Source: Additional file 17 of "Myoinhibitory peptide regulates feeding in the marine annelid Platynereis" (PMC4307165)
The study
The authors examine where myoinhibitory peptide (MIP) is expressed in late larvae and young juveniles, and test by soaking in synthetic peptide and by morpholino knockdown whether it affects gut activity, feeding and growth.

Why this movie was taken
It accompanies an assay in which 7-day-old postlarvae are given the microalga Tetraselmis marina and the algal cells in the digestive system are counted. The movie shows a 7-day-old Platynereis (green) with Tetraselmis cells (red, autofluorescence of their own chlorophyll), in a single panel. It was filmed on a Zeiss AxioZoom microscope with an AF488 fluorescence filter. The source of the green signal is not stated; no label is mentioned. Whether this animal was peptide-treated or a control is not stated. The file has 134 frames; frame interval, playback speed and scale are not given, and no clock or scale bar is visible in the first and last frames.

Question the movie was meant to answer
How does the postlarva behave among the algal cells, and does the number or position of algal cells in or on its body change during the movie?

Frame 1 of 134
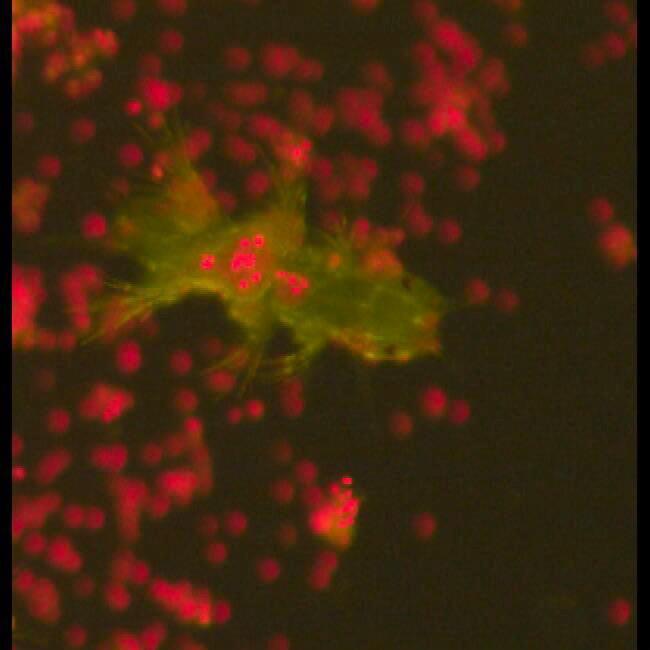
The animal is a three-segmented *Platynereis* postlarva, at about the age when yolk gives way to feeding. Muscles bend its trunk and swing paired parapodia, whose chaetal bundles grip and push while cilia help it glide. Food passes from the mouth through a muscular pharynx, where jaws are developing, into the midgut for digestion and then the hindgut; gut muscle and cilia mix and move the contents. Neuropeptides can tune such activity, and the study asks whether MIP does so here. *Tetraselmis* chlorophyll acts as a built-in food tracer, while the body glow is probably autofluorescence, since no label is mentioned.

The postlarva now lies slightly bent among abundant algae, with parapodia and chaetae spread. Two dark spots near one end are probably eyes, which would make that broad end the head. Roughly a dozen algal cells or fragments form two groups along the mid-trunk, with another single one toward the tail. They are sharp while most surrounding algae are blurred, so they lie near the worm's focal plane, and their midline grouping suggests they have already been swallowed into the gut. Cells stuck to the body surface remain possible; they should become distinguishable if the worm moves. One still frame cannot show ingestion or peristalsis, and the treatment is unknown.

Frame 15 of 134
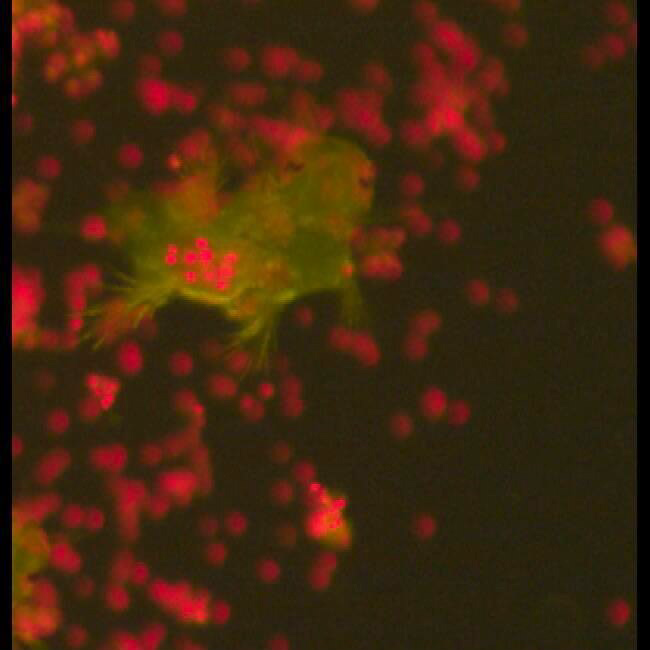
The gut is moving its contents while the body wall stays nearly still. Up to about frame 10, the trunk and its spread parapodia hardly shift, yet the algal cells along the midline change places: the central clump loosens, the forward group closes in on it, and the whole set begins to drift tailward. This makes cells simply stuck to the skin unlikely and strengthens the case for swallowed algae in the midgut, although surface cilia could also carry particles. Gut-wall contractions, beating gut cilia or both are probably responsible; the movie cannot separate them.

The postlarva then swings its head quickly to the opposite side, probably by shortening the longitudinal muscles on that flank, while its rear chaetae hold their place as an anchor. Both dark eye spots move with the broad end, supporting its identity as the head. The algae end as a compact group farther tailward; this shift had started before the swing, so the bend can have added to it but did not begin it. About a dozen remain, with no clear ingestion or loss. A second animal, probably another postlarva, pushes in at the edge of the field.

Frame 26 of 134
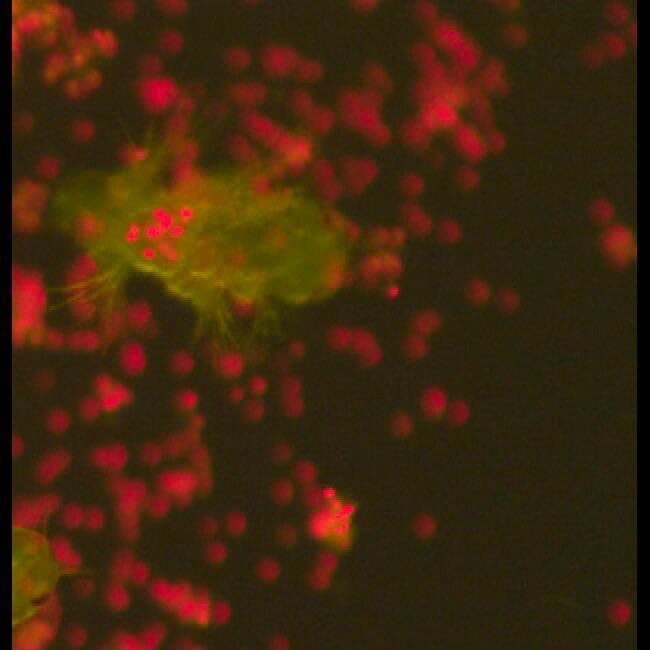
The postlarva holds its bend until about frame 24, then quickly swings its head back and straightens, probably as the shortened flank relaxes and the opposite longitudinal muscles contract. The trunk and rear chaetae also shift tailward, so the chaetae are now a slipping or repositioned support rather than a fixed anchor. The eyes are lost from view, probably because the head rolled or tilted.

The gut contents are calmer than before. The forward algae spread slightly while the body is bent, then the whole group rides with the trunk through the swing and keeps nearly the same pattern. This fits cells held in the gut lumen, though firm attachment to the skin would look similar; the earlier rearrangement still favours the gut. About ten to twelve remain, with no clear ingestion or loss.

A separate algal cell beside the front chaetae moves away from the flank, pushed by chaetae, carried by ciliary flow or swimming with its own flagella. The second animal settles at the edge of the field, where its eye spot shows that it is another postlarva, with algae lying beside its head.

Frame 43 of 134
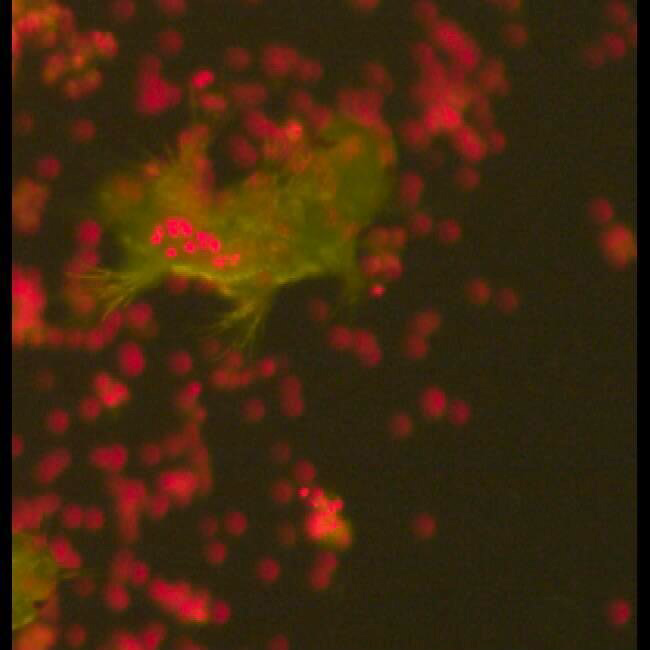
The postlarva is probably swallowing. It first crawls headward, pushing its head over a patch of algae while its tail end stays put; by frame 35 the tail has followed. Its chaetae probably grip in turn as the longitudinal muscles relax and shorten, and cilia may add thrust. At frame 35 a string of algal signal reaches from that patch tailward along the head midline. Through frame 37 its leading small, sharp spot, joined by a second, moves steadily toward the midgut inside the darker pharynx, while the head itself moves back only slightly and the blurred patch stays put. The path lies in the midline pharynx lumen, which other animals of this study show as a narrow slit behind the eyes. By frame 38 the spots are gone, either passed into the midgut or out of focus, so intake remains unproven. A sharp cell under the head stays outside.

The midgut algae, spread into a forward and a rear group as the trunk stretched, close into one clump by frames 38–39 while the head is still straight, then form an oblique band as the head bends toward one flank from frame 40. Body shortening could drive this, alongside gut muscle and cilia. About a dozen remain distinguishable.

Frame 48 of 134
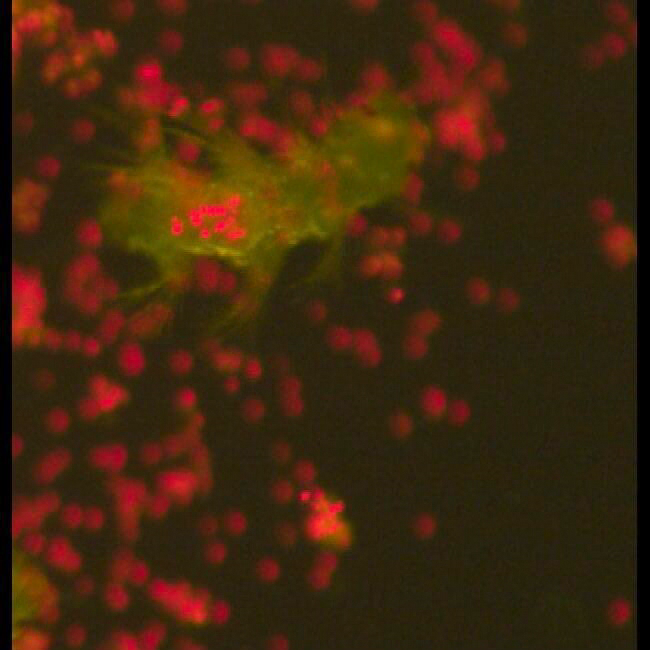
The postlarva uses its parapodia to come out of the turn and advance. At frame 44 the front parapodium on the outer side of the bend reaches out and a nearby free alga shifts away from the body; by frame 46 the limb has pulled back. On the inner flank, chaetae fan out and algae are carried tailward from frame 44 to 48, as expected from a backward power stroke, probably helped by ciliary flow. The head straightens and moves forward while the tail end lags, so the trunk also lengthens, probably as the shortened longitudinal muscles relax.

The swallowed algae change from an oblique band to a compact, rounder cluster, with one cell still trailing. Most of this regrouping occurs by frame 46, before the largest body shift, so gut-wall movement or cilia may contribute alongside bending. A few more cells become distinguishable, about a dozen or slightly more, probably as overlapping ones separate; none is seen passing from mouth to gut.

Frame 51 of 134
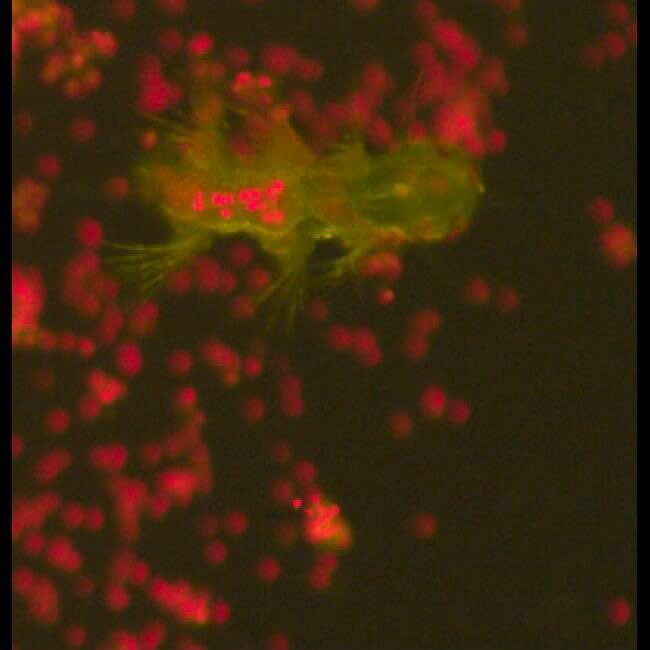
The postlarva completes its turn and crawls forward, straightening into line with its trunk by frame 50 and then nearly pausing. The shortened flank muscles probably relax while the opposite longitudinal muscles contract. The tail now follows the head, though less far, so the body advances as well as lengthens. Chaetae on the formerly inner and outer flanks spread as parapodia reposition, and two free algae are carried headward near a limb tip, probably pushed by it or drawn along in its flow.

The swallowed algae travel with the trunk, while several blurred cells beside the opposite flank stay almost in place as the body slides past. This again favours algae held in the gut. They also spread from a compact cluster into a longer midline row, as expected if stretching the trunk lengthens the gut; gut muscle or cilia could add to this. About a dozen remain, with no visible ingestion or loss. The second animal leaves the field.

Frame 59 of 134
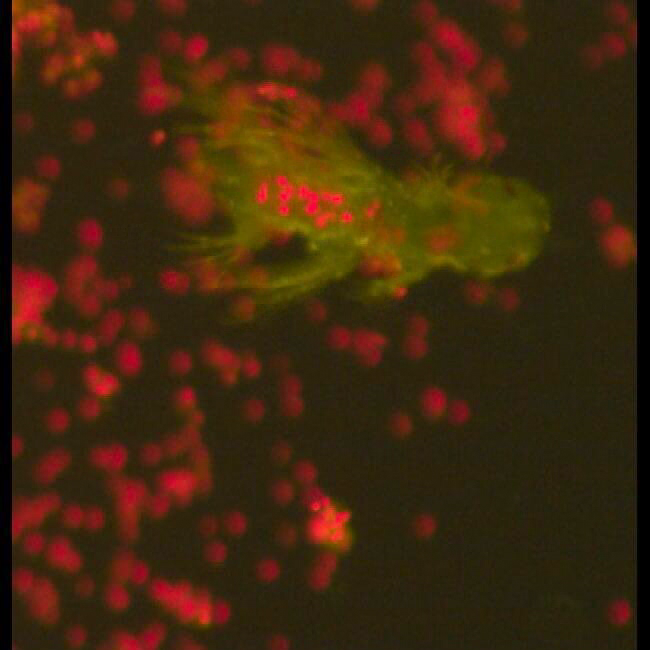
The postlarva crawls headward in two steps, using its parapodia as paddles. It makes a short advance by frame 54, nearly pauses through frame 56, then moves faster. During the faster step, the mid-trunk limbs of both flanks sweep tailward until their chaetae lie back beside the body, a power stroke probably driven by parapodial muscles. The tail follows the head, so this is real travel, perhaps with ciliary help.

The swallowed algae travel with the trunk. A forward pair separates from the rest during the pause, then the group closes into an oblique row as the limbs sweep, probably because trunk muscles deform the gut; gut muscle may also contribute. One leading cell dims, probably by leaving focus. About a dozen or slightly more remain, with no clear ingestion or loss.

By contrast, a blurred algal clump is uncovered as the tail slides past it. Broad blurred signal over the body can therefore be external algae, unlike the small sharp spots that earlier moved along the pharynx.

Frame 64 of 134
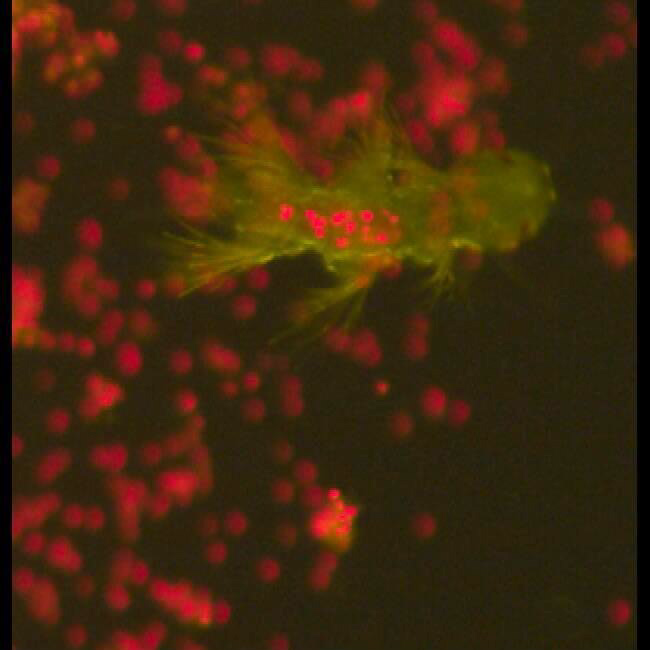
The postlarva makes a rapid side-to-side head sweep, with almost no net advance. The head bends sharply toward one flank by frame 61, is held there at frame 62, then swings back past straight to the other side by frame 64, probably as longitudinal muscles shorten on one flank and then the other. The rear chaetae stay nearly in place, probably as an anchor, while mid-trunk chaetae folded back by the power stroke spread outward again, a likely recovery stroke.

The swallowed algae bunch together as the trunk bends, then spread headward as it straightens, again suggesting that body-wall muscle helps mix the gut. A separate rearmost cell persists, and about a dozen remain.

Blurred signal over the bent head lies where free algae sat before, favouring external cells over pharynx contents. Those algae are displaced as the head returns, but no transfer to the gut is visible. The sweep could be searching or steering; these frames cannot tell.

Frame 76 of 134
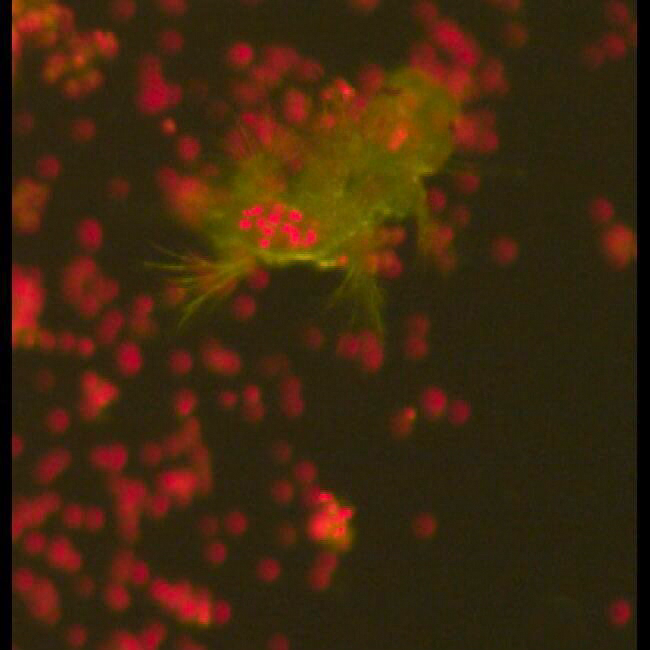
The postlarva is probably swallowing again. It bends its head further into the algae and holds it there, probably by keeping the longitudinal muscles on the inner flank shortened. Both eyes come back into view as the body rolls. The trunk slips slightly tailward, and outer-flank chaetae swing from trailing back to pointing outward, a likely recovery stroke.

At frame 71 algal signal draws out into a fine line on the midline at and just behind eye level. By frame 72 it is a narrow, sharp streak behind the eyes, and through frame 74 it slides tailward inside the darker pharynx, then returns part of the way headward by frame 76. Several cells squeezed in file within the slit-like pharynx lumen would look like this. First appearing near the eyes and moving tailward is the direction of intake, though it has not reached the midgut and its entry through the mouth is not resolved.

The midgut algae bunch, stretch into a row by frame 68 and pack tailward by frame 72. A small pair runs ahead of them at frame 70 but falls back toward the group at frame 71, while the streak is already forming at the head, so these are different cells and the streak is not midgut food coming back up. About a dozen or slightly more stay in the midgut.

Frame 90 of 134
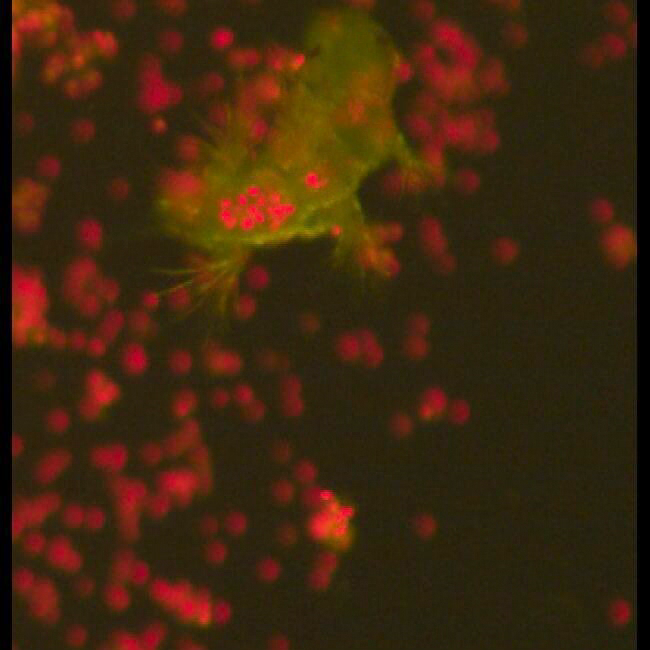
The pharynx holds its algae for several frames and then probably passes them to the midgut. The streak slips tailward at frame 78, trailed through frame 80 by small spots on its head side, probably more food, and returns headward at frame 81, perhaps as the pharynx pumps or the head lengthens. By frame 83 it has given way to separate small spots, one of them close to the midgut. Single spots lie nearer the midgut at frame 85 than at 84 and at its head-side edge at frames 86–87, as expected if cells are released a few at a time.

The midgut algae spread forward by frame 83, split into front and rear groups by frame 88, then pack tailward by frame 90, leaving a pair in front. The rear trunk stays nearly still through most of this, so gut-wall contraction or cilia probably contribute besides bending. The midgut now holds roughly 14 to 16 distinguishable cells, a few more than before, which fits swallowing, although separating overlaps could add to the rise and no single cell was followed across.

The postlarva meanwhile lengthens and partly straightens its head region, then from frame 83 bends it further toward the same flank as before, probably by longitudinal muscle shortening, while the front parapodium reaches out.

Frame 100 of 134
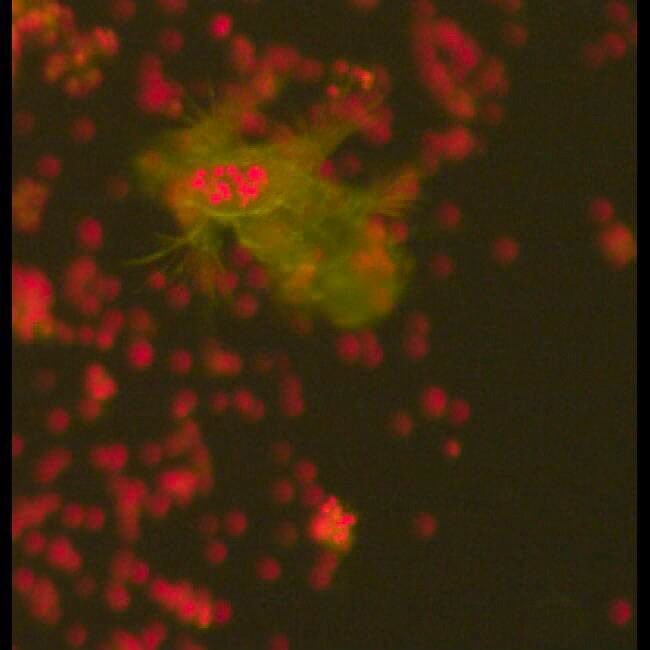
The postlarva sweeps its head across to the other flank in two phases, turning away from the algae it had been probing. It passes through straight by frame 95, nearly pauses through frame 98, then bends sharply by frame 100, probably as longitudinal muscles shorten on the new inner flank. The rear trunk hardly moves until that last bend, when it slips tailward and swings the opposite way, so the rear chaetae anchor it only partly. Outer-flank parapodia spread their chaetae, perhaps as braces.

The forward pair joins the midgut group by frame 92. The algae then round up into a loose ring, probably lining a rounded chamber around fluid or unlabelled contents, and flatten as the trunk bends. Packing began while the rear trunk was still, favouring gut muscle or cilia. About 14 to 16 remain and no foregut streak reappears, consistent with swallowing but not proving it. Blurred signal over the head is probably external algae.

Away from the worm, one algal cell leaves its stationary neighbours, probably swimming with its flagella.

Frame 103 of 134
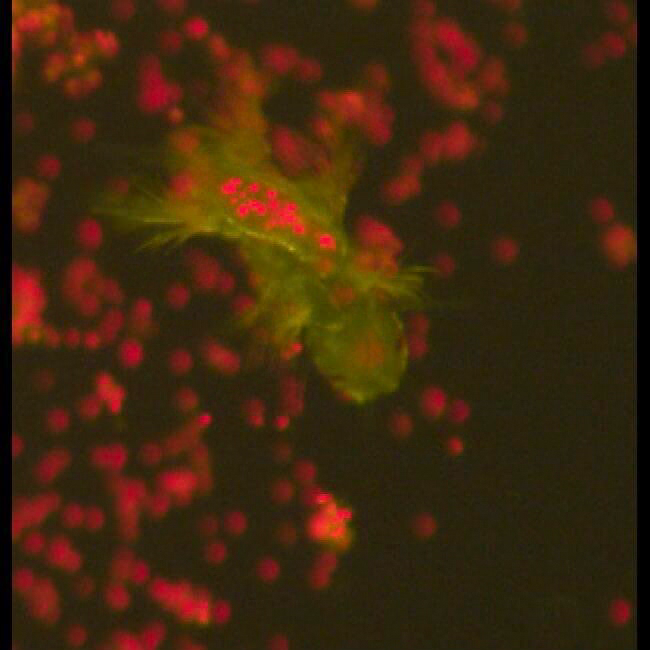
The postlarva comes out of its sharp bend by lunging headward. The head swings away from the inner flank and pushes forward fastest by frame 101, then the trunk and tail follow, so it advances as well as lengthens. Inner-flank longitudinal muscles probably relax while the rear chaetae on that side sweep from a wide fan to trailing tailward, a likely power stroke, perhaps with ciliary help.

The gut lengthens with the trunk, and its rounded algal group stretches into a narrower midline row. A blurred signal at the group's head-side edge at frame 101 becomes a separate sharp spot by frame 103. It is probably a cell pushed headward from the group or coming into focus, rather than a proven new meal; about 14 to 16 remain.

Blurred algae overlying the head at frame 100 stay almost in place as the head leaves, which supports their being external. The faint signal now over the head lies where free algae had been, so it is probably external too.

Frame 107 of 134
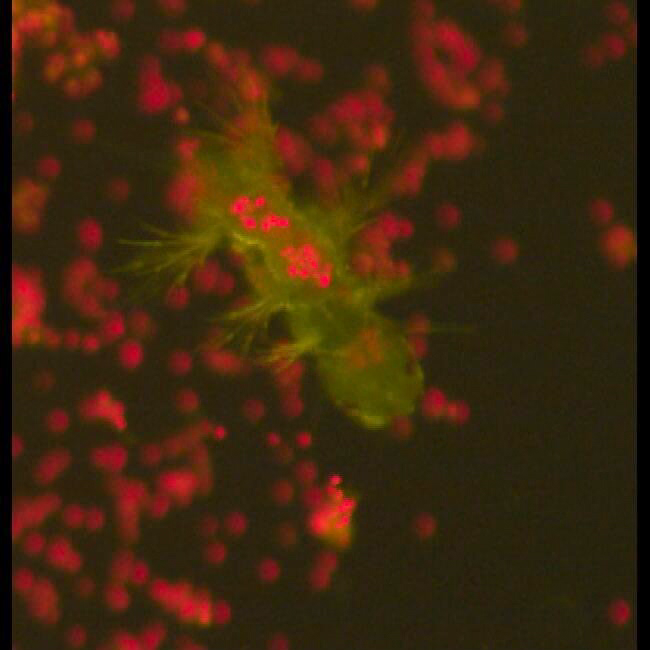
The midgut splits its contents into two groups as the postlarva straightens and creeps headward. A gap appears by frame 105 and is clear by frame 107, while the leading cell that stood apart closes up with the front group. The algae span nearly the same length as before, so stretching alone does not explain this. A local gut-wall constriction probably pushes cells apart, though body straightening or gut cilia could contribute. About 14 to 16 cells remain, so this is redistribution without clear intake or loss.

Flank muscles are probably balancing out as the head advances a little. On the formerly inner flank, folded chaetae fan outward from both front and rear parapodia, a likely recovery after the power stroke.

Blurred algae over the head stay almost fixed as it slides forward, further supporting an external position. A free cell ahead drifts tailward toward the head's flank, in ciliary current or by swimming, but is not seen being eaten.

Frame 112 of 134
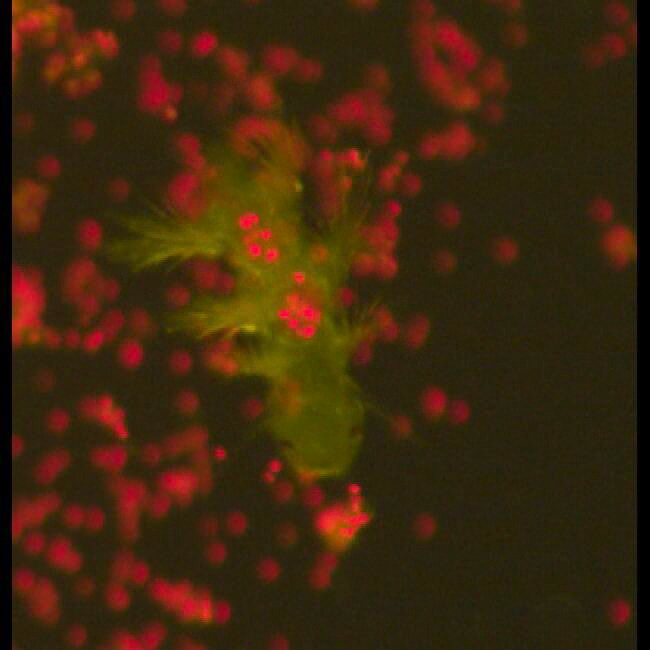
The postlarva swings its head across to the opposite flank by frame 110, partly returns, then crawls forward, probably by alternating longitudinal-muscle contraction. Its tail follows by frame 112 as the trunk straightens. The outer-flank front chaetae spread by frame 109, then fold tailward, a likely power stroke.

The midgut algae that had split into two groups are bridged by frames 108–109, as rear cells string out headward. By frame 112 a single cell sits between the groups. Any constriction was therefore brief or leaky, and straightening of the gut could drive much of this exchange. About 14 remain distinguishable, with no clear gain or loss.

Blurred algae over the head at frame 107 stay in place and are uncovered as it swings away, while another free patch becomes overlain, confirming both as external. Two cells ahead shift aside with the head and partly back, and a nearby clump shifts similarly, probably displaced by water flow. Neither is seen entering the mouth.

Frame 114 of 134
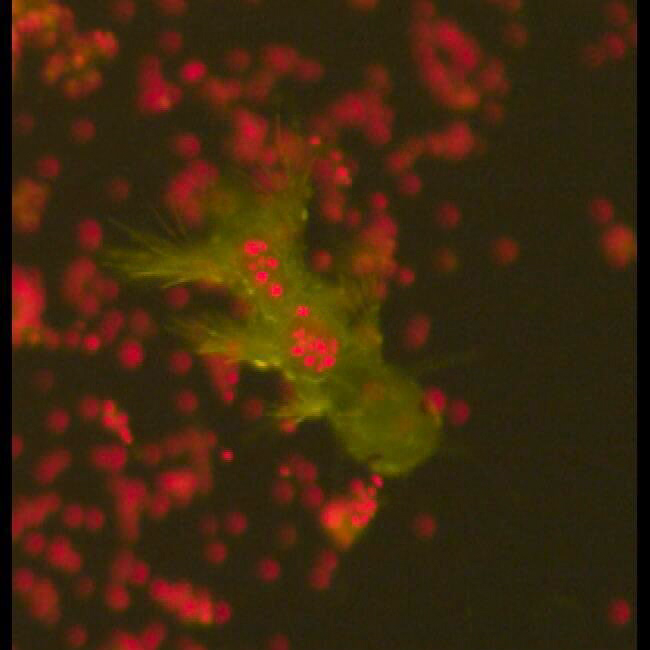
The postlarva steers and crawls at the same time. Its head swings toward one flank mainly by frame 113, probably as that flank's longitudinal muscles shorten. The trunk then makes its larger headward step by frame 114. On the inner flank, the outspread mid-trunk chaetae fold tailward, a likely power stroke, while on the outer flank the mid-trunk chaetal tips stay almost in place as their base moves forward, consistent with grip.

The midgut keeps its two algal groups, with the single cell still between them at about the same spacing. Unlike the previous interval, bending and crawling produce little exchange, so mixing does not follow every body movement. More cells separate in the front group, but the total stays about 14 to 16.

A blurred alga over the mid-trunk is left outside as the body passes, so it was external. Small cells at the clump ahead shift toward the head's new path, probably in its water flow; none is seen entering the mouth.

